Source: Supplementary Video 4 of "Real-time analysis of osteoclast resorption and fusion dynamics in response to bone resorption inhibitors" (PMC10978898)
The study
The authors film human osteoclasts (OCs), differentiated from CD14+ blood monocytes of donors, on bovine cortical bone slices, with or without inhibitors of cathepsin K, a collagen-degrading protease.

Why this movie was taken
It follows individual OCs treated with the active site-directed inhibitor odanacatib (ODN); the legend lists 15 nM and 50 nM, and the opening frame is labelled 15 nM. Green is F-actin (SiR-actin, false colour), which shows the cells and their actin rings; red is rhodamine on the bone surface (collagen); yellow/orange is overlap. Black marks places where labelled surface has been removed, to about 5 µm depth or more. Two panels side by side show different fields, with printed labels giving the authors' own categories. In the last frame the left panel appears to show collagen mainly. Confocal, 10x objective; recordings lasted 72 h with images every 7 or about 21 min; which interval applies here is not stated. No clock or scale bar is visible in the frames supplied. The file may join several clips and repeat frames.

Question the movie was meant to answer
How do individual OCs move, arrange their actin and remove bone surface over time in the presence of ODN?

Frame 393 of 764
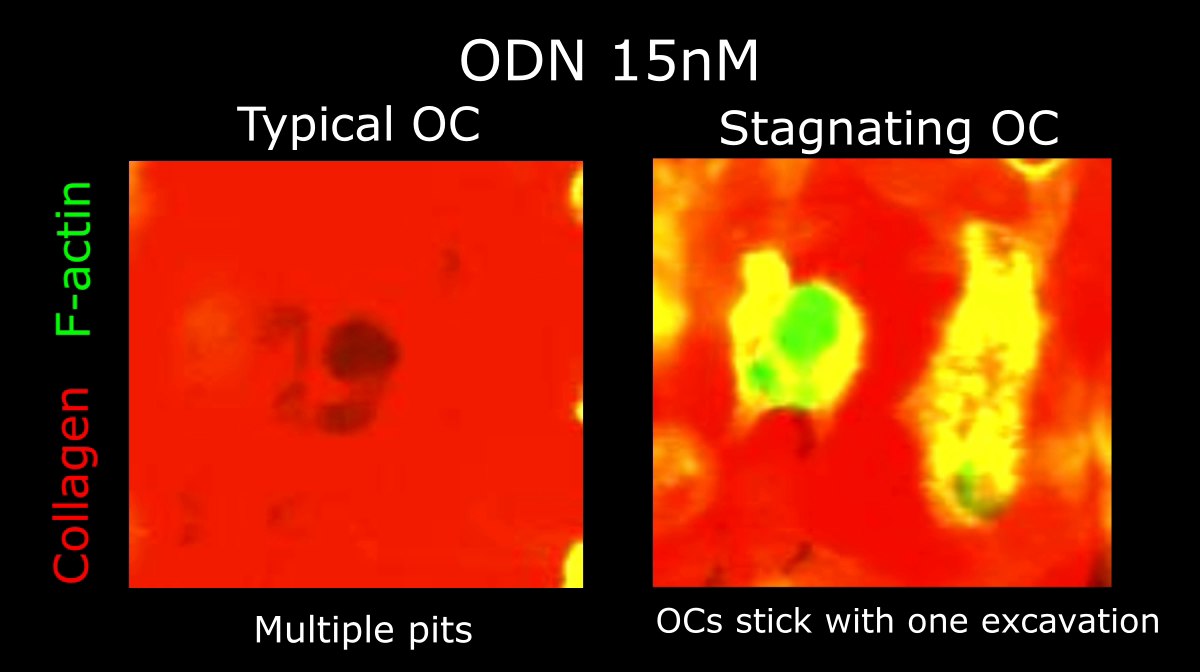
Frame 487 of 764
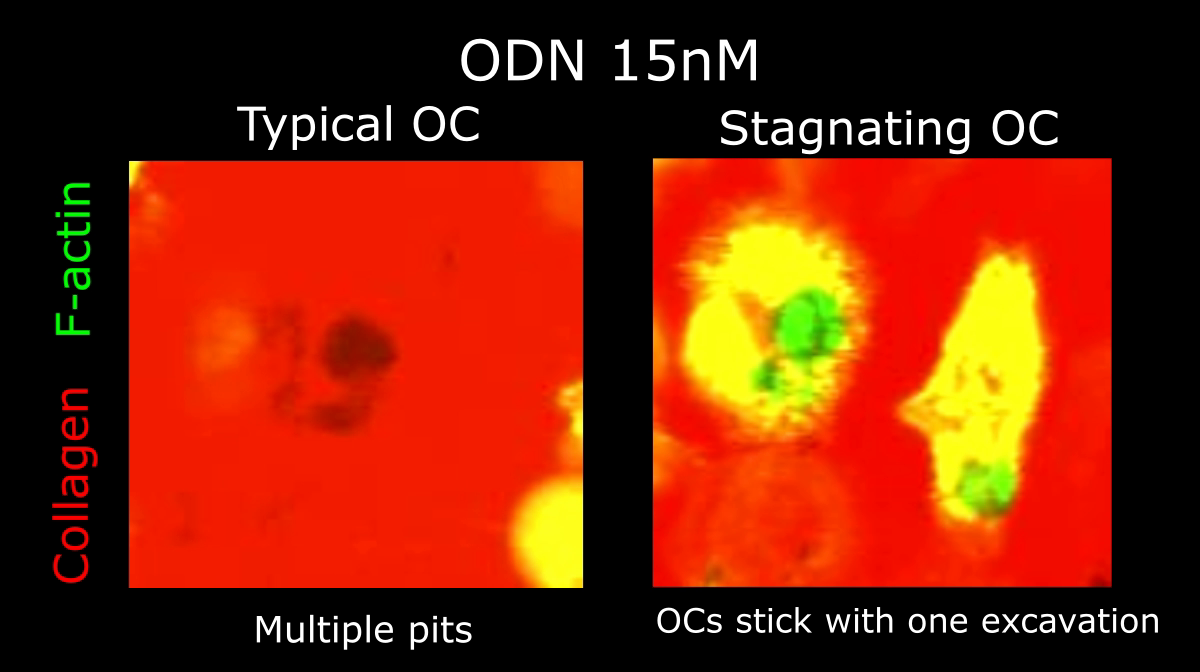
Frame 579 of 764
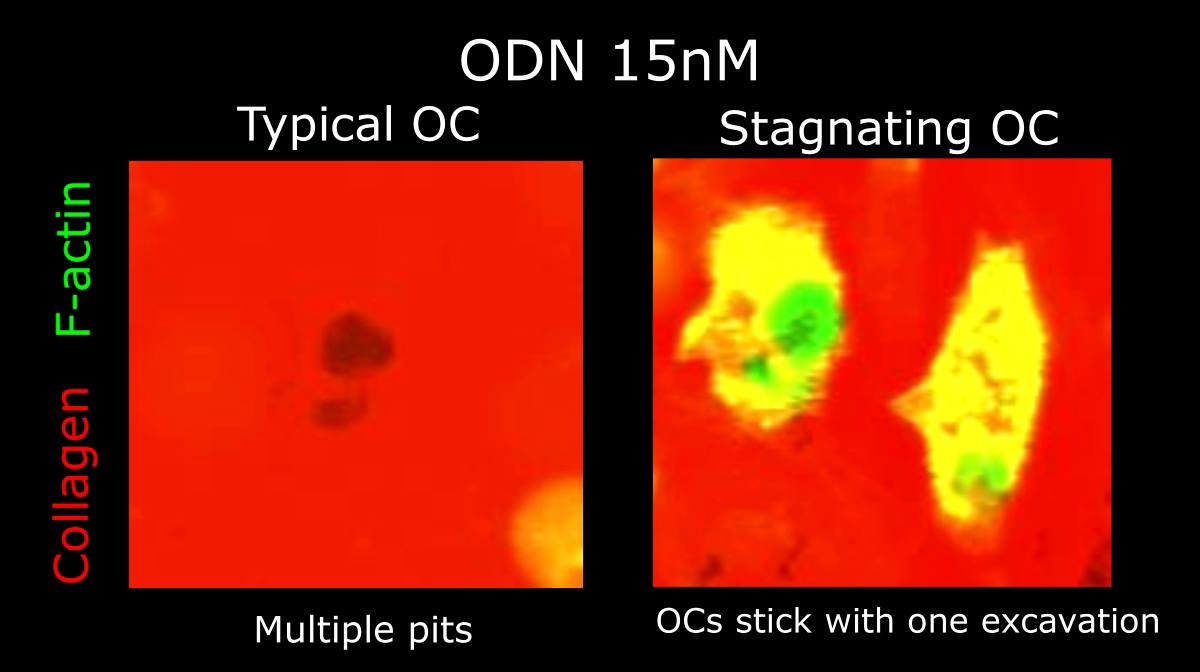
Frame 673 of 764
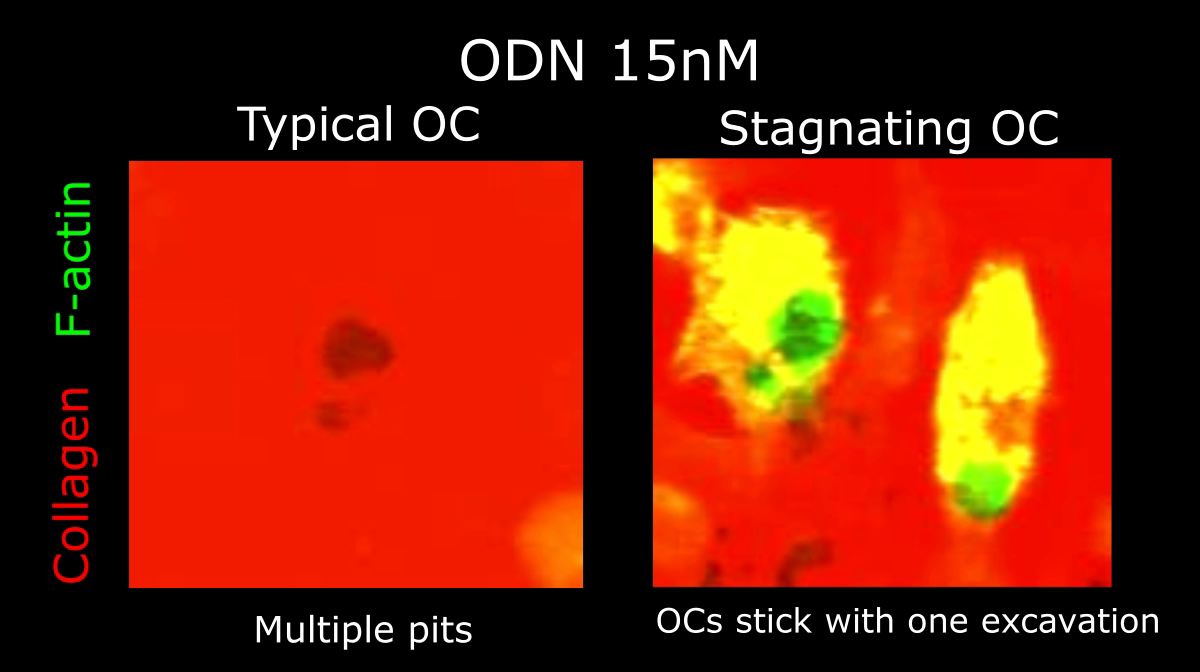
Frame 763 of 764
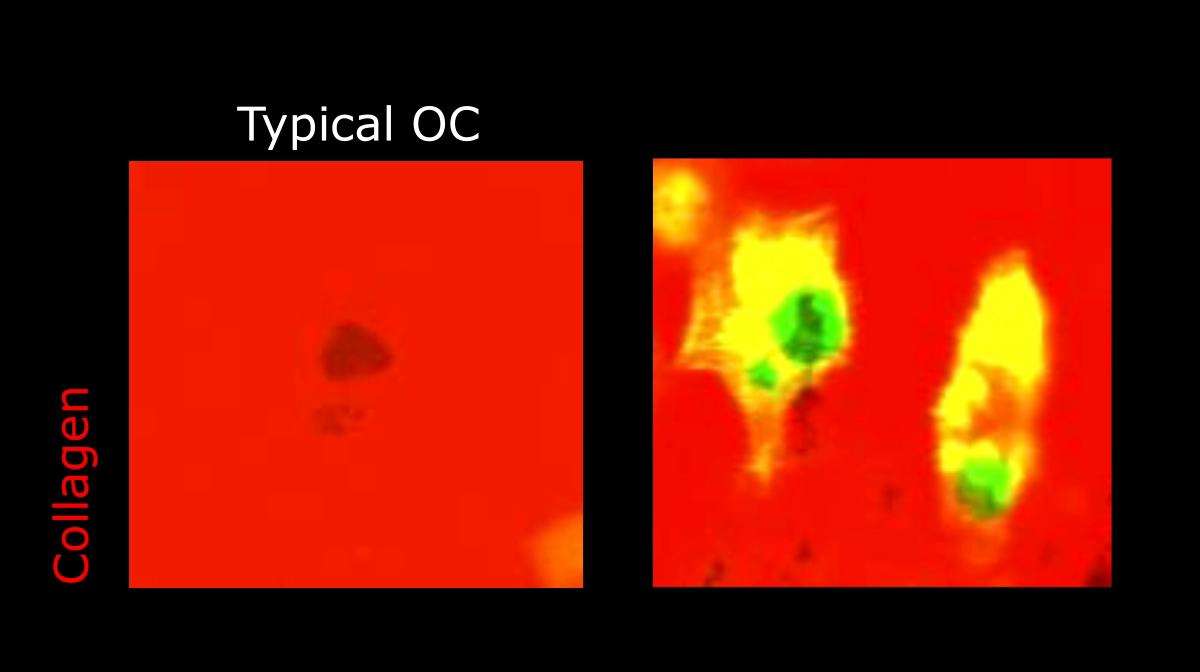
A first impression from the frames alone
F-actin over the main pit floor clears, refills and clears again, independently of the other two actin-filled pits. Seen: actin is patchy in the lower part of the floor at 487-579, more even around 617, strongly cleared in the centre at 658-742, and partly back at 763. During the second clearing, the early spot in the same cell keeps its actin and the second cell's pit is covered by a compact actin patch (637-700). Three pits in one field behaving differently argues against bleaching or a field-wide focus change. Related cultures associate central actin with the ruffled border. Inference: the resorptive membrane may withdraw and rebuild in bouts while the cell stays put, with each pit regulated separately. A pit floor sinking below focus could mimic the clearing, but would less easily explain two refills.

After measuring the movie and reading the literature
Actin thins for hours in one stalled pit
In 1 of 3 pits in one drug-treated field, the actin signal on the pit floor fell far for many images and only partly returned, but smaller ups and downs also occur in the other two pits and in an untreated pit, so this looks like ordinary actin rearrangement, possibly mixed with focus change.

A resorbing osteoclast seals bone with an actin ring and presses an actin-rich ruffled membrane on the pit floor. The first reader saw floor actin clear, refill and clear again in one stalled, odanacatib-treated cell, and inferred bouts of membrane withdrawal with each pit acting alone.

The tests that went against this come first. Applying one rule to all three pits, sustained lows occur 3 times in the main pit, 2 times in the early spot and 2 times in the second cell's pit. The main pit's first dip, two images deep to 164, is shallower than its neighbours' lows. An untreated control pit also fluctuates, from about 230 to 107 and up again, before its cell leaves. So neither a two-cycle rhythm nor a link to the inhibitor is supported. Z-stacks and a membrane or proton-pump label, needed to show ruffled-border withdrawal, do not exist for this cell.

What remains is one long low in 1 of 3 pits. Main-floor green goes from 242 at frame 653 to 87 at 709, rises to about 150 at 725-731, drops again and ends near 165. The low from 687 lasts 18 distinct images. At 699-721 the main pit averages 110, the early spot 214 and the second pit 240. Bleaching alone cannot do that. Focus could contribute: pits differ in depth, the recording is one 20 µm plane, red falls with green, marks outside the cells darken at 687 and 735-739, and the bright rim of the pit dims in the deepest images. Clipping hides all change above saturation.

The bare patch changes outline and position, lying below pit centre at 557-561 and above it at 731 and 761, while the pit hardly widens. Redistribution of actin inside the pit fits best, but this is an inference at about 0.55 against 0.33 for depth change.

The authors already describe stalled cells as orienting their sealing zone and ruffled border in successive directions, and Fig. 4C shows the final state of this field. All seven figures were opened; none plots floor actin. Fig. S4's picture could not be viewed. The nearest earlier paper, PMC5482982, reports central actin rising in pits and continuous sealing-zone reorganisation. Of two T06-stalled cells, one fluctuates and one fills once. What is left as new is a measured fall and partial return in a single cell.

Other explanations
(1) Depth or focus change of the floor or cell, about 0.33. FOR: one 20.2 µm plane, focus only initially set to bone; centre red and green fall together, r=0.94; rim dims at 709, 735, 739; marks darken at 687, 735-739. Pits of different depth need not respond alike, so independence does not exclude it. AGAINST: little focus signature at 699-721 (trail index 2-13 against 41 at 687), refill at 609-621, patch changes place.
(2) Withdrawal and rebuilding of the ruffled border in bouts, about 0.08. FOR: central F-actin is scored as ruffled-border formation in PMC5482982. AGAINST: 1 long low in 1 of 3 pits, other lows no different from those in neighbouring pits, control pit fluctuates too, no marker.
(3) Dimming/bleaching exposed by clipping, about 0.04 as sole cause. FOR: clipped fraction of field falls about 0.15 to 0.10; it and trail darkness fit 71% of main-floor variance, though the clipped fraction includes this cell. AGAINST: the other two pits stay at 214-240.
(4) Splice/repeat artefact: rejected, many distinct images.

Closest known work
Nearest: PMC5482982 (opened): same SiR-actin/rhodamine method in osteoclasts making pits; ruffled-border actin increases during pit formation, central F-actin marks its formation, and the SZ over a pit is very motile, suggesting continuous reorganisation. Left as new: only a measured long fall and partial return of floor actin in 1 inhibited cell.
PMC10978898 (source, opened): same cell; reorientation described, no floor time course found.
PMC12266958 (opened in passages): stagnating OCs with ODN/T06 in co-culture, same description.
PMC7460581 (opened in passages): actin kymographs in trench mode.
PMC9255968 (opened in passages): sealing-zone cores fluctuate with periods of about 100 s or less; not the floor, not hours.
PMC12111861 (opened in passages): actin-wave review, concept only.
PMC8042231 (opened; search words met only its reference list). PMC3605329 (not opened; summary: patchy membrane folds inside rings).

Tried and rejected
Threshold masks merged the main and early pits, replaced by tracked discs. First Video 3 discs missed the floor, replaced. Edge sharpness was uninformative because of saturation; trail darkness can also change when cells uncover marks. Claim of two distinctive clearings: rejected after applying the same rule to all pits. Claim that it is special to inhibited cells: not supported, as an untreated pit fluctuates; that pit is small and its cell partly covers it and then leaves, so it is a limited control. Periodicity not tested: too few events.

